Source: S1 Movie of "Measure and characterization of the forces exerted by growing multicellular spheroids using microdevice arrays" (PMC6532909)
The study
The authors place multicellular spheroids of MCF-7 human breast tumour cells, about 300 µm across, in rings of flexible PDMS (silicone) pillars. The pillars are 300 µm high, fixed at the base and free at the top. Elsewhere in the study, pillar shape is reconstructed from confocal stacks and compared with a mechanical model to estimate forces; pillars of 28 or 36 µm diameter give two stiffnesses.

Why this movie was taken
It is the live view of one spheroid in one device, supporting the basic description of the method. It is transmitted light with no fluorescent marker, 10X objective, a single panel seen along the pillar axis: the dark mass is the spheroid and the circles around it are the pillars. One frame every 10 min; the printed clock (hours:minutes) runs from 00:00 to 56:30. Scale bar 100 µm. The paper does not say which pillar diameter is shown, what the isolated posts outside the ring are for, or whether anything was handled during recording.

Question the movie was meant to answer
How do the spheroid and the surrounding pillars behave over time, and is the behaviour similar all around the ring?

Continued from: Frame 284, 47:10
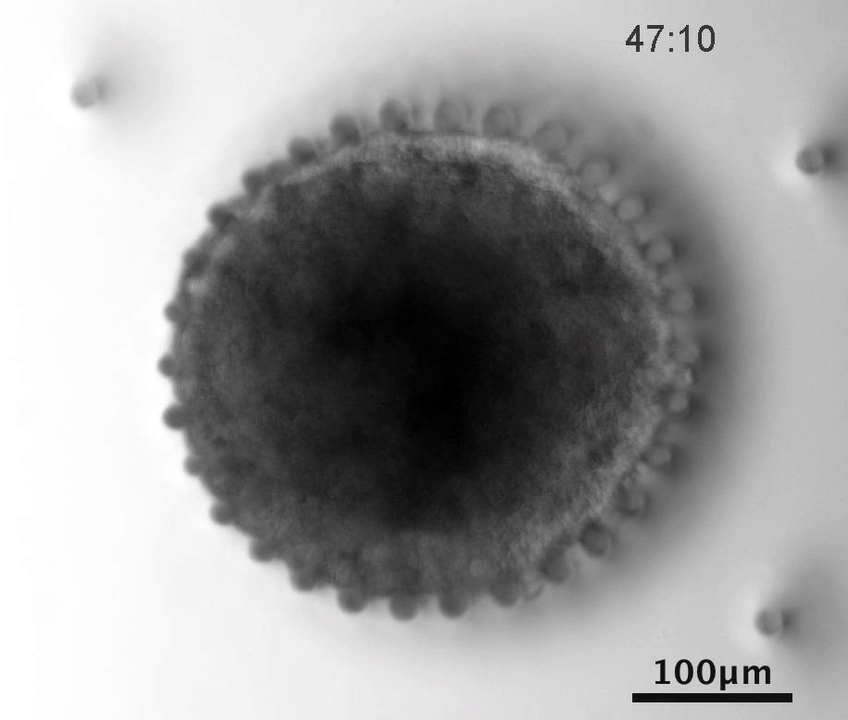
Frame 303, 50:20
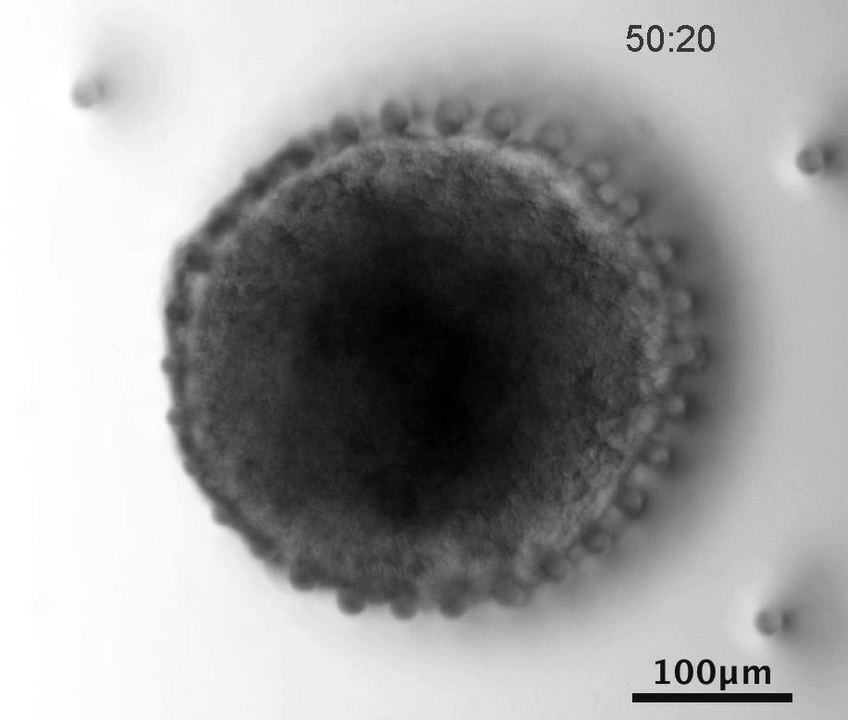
The spheroid's surface cells are now enclosing the left-hand pillars, linking up around their outer faces, and the outward load on the ring is beginning to fall. Tissue first bridges the upper left posts by about 48:40. A faint film then appears outside the left shoulder of the ring, and by 50:20 a continuous band covers posts from the upper left to the lower left. It reaches roughly 10 µm beyond one post at the shoulder.

Passive squeezing should leave separate bulges in the gaps, so the smooth, nearly straight outer edge better fits crawling cells joined into a cohesive sheet, probably pulled taut by actomyosin tension. Tissue overlapping the posts at another height remains possible. The pale line inside the posts may mark thinner tissue or an optical boundary.

Against the fixed isolated posts, left pillars that still show as knobs come back inward by about 2 µm, and right and lower right pillars by about 2-3 µm; a few on the lower left and upper right hold their place. The sheet could pull on the left, but the right-hand posts return although granular tissue only crowds them without enclosing them. Cells gripping those posts from inside, or a drop in the outward pressure, must therefore contribute. The top and bottom posts still protrude and hardly bend, so the response remains uneven.

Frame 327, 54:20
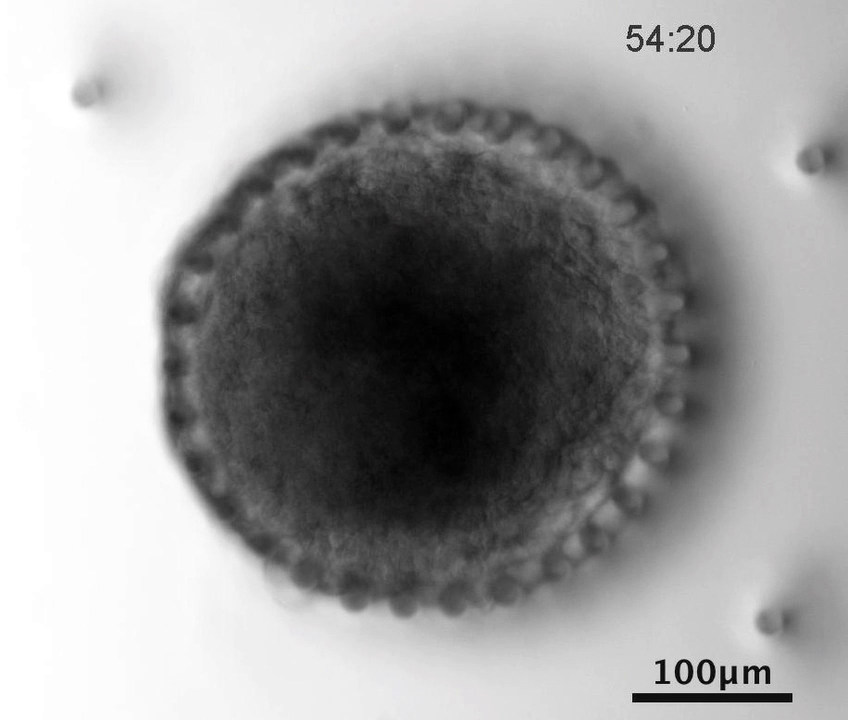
The spheroid's surface cells are extending their enclosing sheet until it spans the left, top and upper right of the ring, while the outward bending continues to unload. Tissue caps the upper right posts from about 52:10, before the top posts are fully bridged, and by 54:20 the two stretches form a nearly continuous arc. Enclosure therefore probably begins at more than one place, not as a single front moving from the left. A faint film also appears outside the lower left posts from about 53:00.

Right and upper right pillars come inward by about 3-4 µm and the lower left ones by about 1-2 µm, while the isolated posts stay fixed. The lower right posts had already returned, and the upper left posts, now inside the band, lie close to their early positions. This fits a cohesive sheet contracting through actomyosin like a belt, although falling outward pressure could also let the silicone recoil, and must be considered on the right, where posts return with little enclosure.

Pale patches widen inside the left and lower right posts, so the tissue there is thinning or drawing away. Cells moving into the sheet or the core compacting could cause this. The right and lower posts remain less enclosed.

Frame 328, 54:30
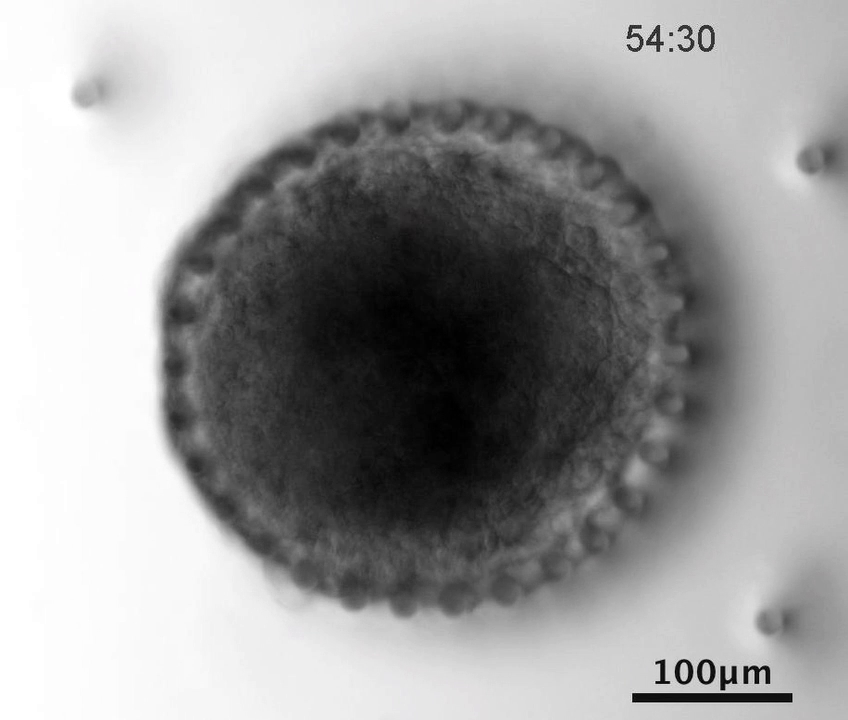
The spheroid does not visibly change its shape or its load on the ring over these ten minutes. Tissue on the right flank shifts by only about a micrometre, no more than in the preceding intervals, and its outer margin stays where it was. A fine dark crease in this tissue, already hinted at over the previous half hour, looks a little sharper, with rounded, probably cell-sized bodies between it and the posts. It may mark a fold or a boundary between the compact inner mass and looser surface cells, but nothing has pulled away along it.

Ring pillars and isolated posts hold still within about 1 µm, and the enclosing sheet on the left and top stays unchanged. An abrupt contraction, or failure of links between the sheet and the core, could have shown up as a local jump in pillars or tissue, and none appears. The forces are therefore close to balanced on this timescale, and the slow remodelling of the past hours simply continues.

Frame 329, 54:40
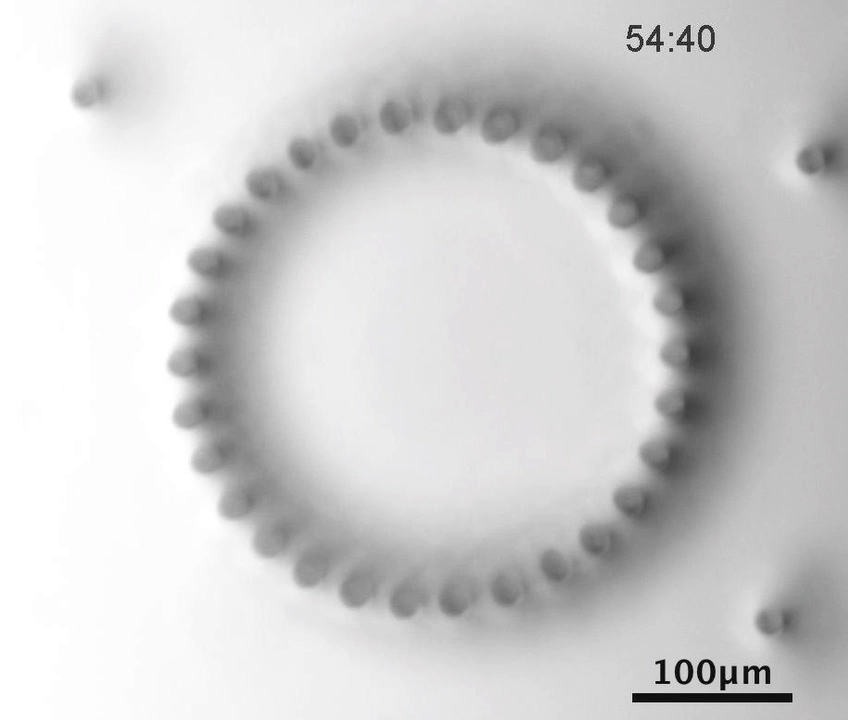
The living aggregate is gone from the ring, so this frame shows the silicone's response to unloading. Both the core and the sheet that wrapped the pillars vanish within one interval, leaving no visible cells or debris. Death or migration could not clear so much attached tissue so fast, and nothing in the tissue foreshadowed it ten minutes earlier. Deliberate removal by enzymatic detachment, lysis or flushing is most likely, perhaps to record an unloaded reference, though whole-spheroid escape past the free pillar tops is possible.

The isolated posts stay fixed while the left and lower left pillars spring inward by very roughly 2-4 µm, with the earlier tissue edge making this hard to read exactly. One pillar on the upper right recoils by a similar amount, and the upper left, right, top and bottom ones barely move. The cells were therefore still pushing outward on net in a few places, chiefly at the lower left. Over most of the ring the outward bending had already been given back before the tissue left, so pull and push were then close to balanced or the tissue had gone slack. No group of posts springs clearly outward, so net inward traction is not shown.

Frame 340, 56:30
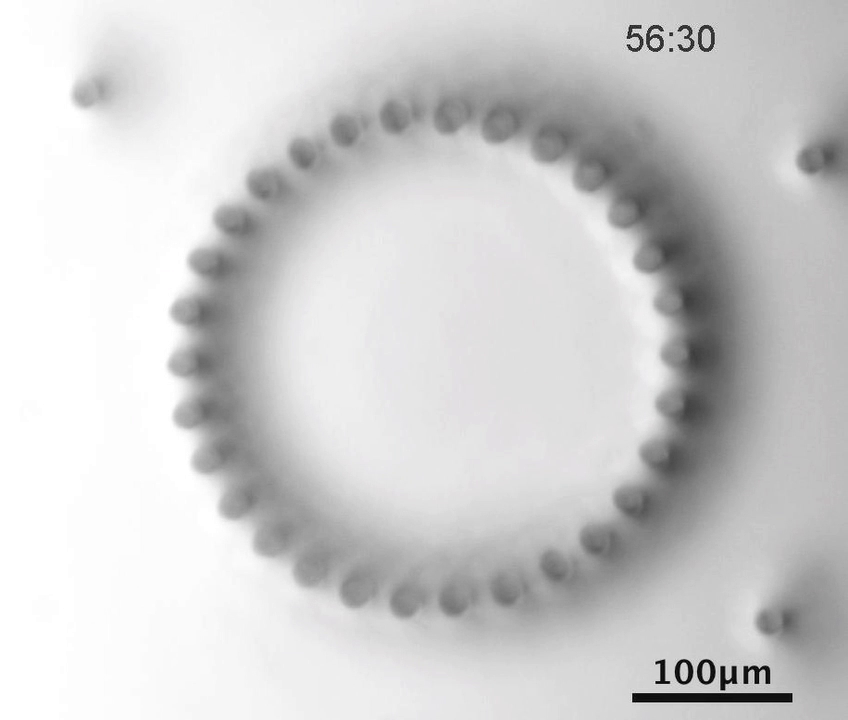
The ring stays empty and mechanically at rest. No cells reappear among the posts, and over 110 minutes every pillar holds its position within about 1 µm, as do the isolated posts.

The recoil was therefore essentially complete within the single interval in which the tissue vanished. That is how an elastic silicone cantilever should behave, and the lack of further creep supports reading the earlier slow outward bending as the cells' changing load rather than the polymer drifting. Once stage drift is removed, these positions also match those of the hours before bending began to within about a micrometre, so they can serve as a zero-force reference and leave little room for a permanent set.

Measured against this rest state, the cells' final load was a small net outward push on a few posts, mainly at the lower left, and not a uniform pressure. It was the remainder of a larger bending, up to about 6-7 µm on both the left and the right some seven to ten hours earlier. Growth probably supplied much of that push, with the contracting sheet perhaps offsetting it later. The clean posts show no residual attached cells, but cannot tell deliberate removal from whole-spheroid escape out of view.

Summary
An MCF-7 spheroid balances growth and tissue rearrangement, which can push outward, against junctional and actomyosin tension, which rounds it and can pull. Silicone pillars report the net load by bending. For about 27 hours the tissue mainly settled and remodelled, without convincing pillar bending. Slight outward shifts on the left and right appeared by 29:30 and clear widening on these opposite flanks by 35:50. Bending peaked between about 44:00 and 47:30 at roughly 5-7 µm on the left, right and upper right. Proliferation probably contributed, though flattening could too. In other work, tumour spheroids growing between silicone walls became denser and relaxed when removed, showing growth-associated stress [PMC3848935].

Around 45:00 tissue filled gaps on the left, by 50:20 a smooth band enclosed those posts, and by 54:20 an arc reached the upper right. The bending meanwhile unloaded, first at the lower right, then on the left and right, until most posts were near rest. The tissue was unchanged at 54:30 and gone by 54:40, probably through deliberate removal. A few posts, mainly lower left, then recoiled inward by about 2-4 µm, so the remaining load there was still outward. The empty ring held steady to 56:30, close to its drift-corrected shape before bending.

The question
The movie answers partly. The spheroid goes from settling within the ring, to pushing pillars outward, to enclosing some of them while the push fades. The behaviour is not similar all around. Left and right posts bend about equally far, while top and bottom posts hardly bend. Unloading starts at the lower right, enclosure on the left. The 00:00, 29:30, 47:10, 50:20, 54:20 and 56:30 frames show this best, with isolated posts separating bending from drift. The cause of the push, pillar adhesion, sheet contraction and behaviour along the pillar axis remain unresolved. One device cannot show whether this asymmetry is typical.

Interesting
1. Cells may form a contractile, cohesive sheet outside the posts. The smooth band at 50:20 and 54:20 makes enclosure fairly convincing, but contraction is tentative, because right-hand posts unload with little enclosure. Live actin and E-cadherin imaging, with local laser cutting or myosin inhibition, could test whether the band pulls.

2. The load rises and then falls before the tissue leaves. The inward return is clear, but it could mean growing traction, slowing growth, or tissue escaping through the gaps and relieving pressure. Blocking division or contractility at about 44 hours, in calibrated devices, would separate these.

3. The visible contact may not be where the force acts. Around 42:20 upper right posts bend although the margin in focus stays short of them, so contact probably lies at another height. Confidence is moderate, since haze hides thin tissue; confocal stacks of labelled cells and pillars over time would test it.

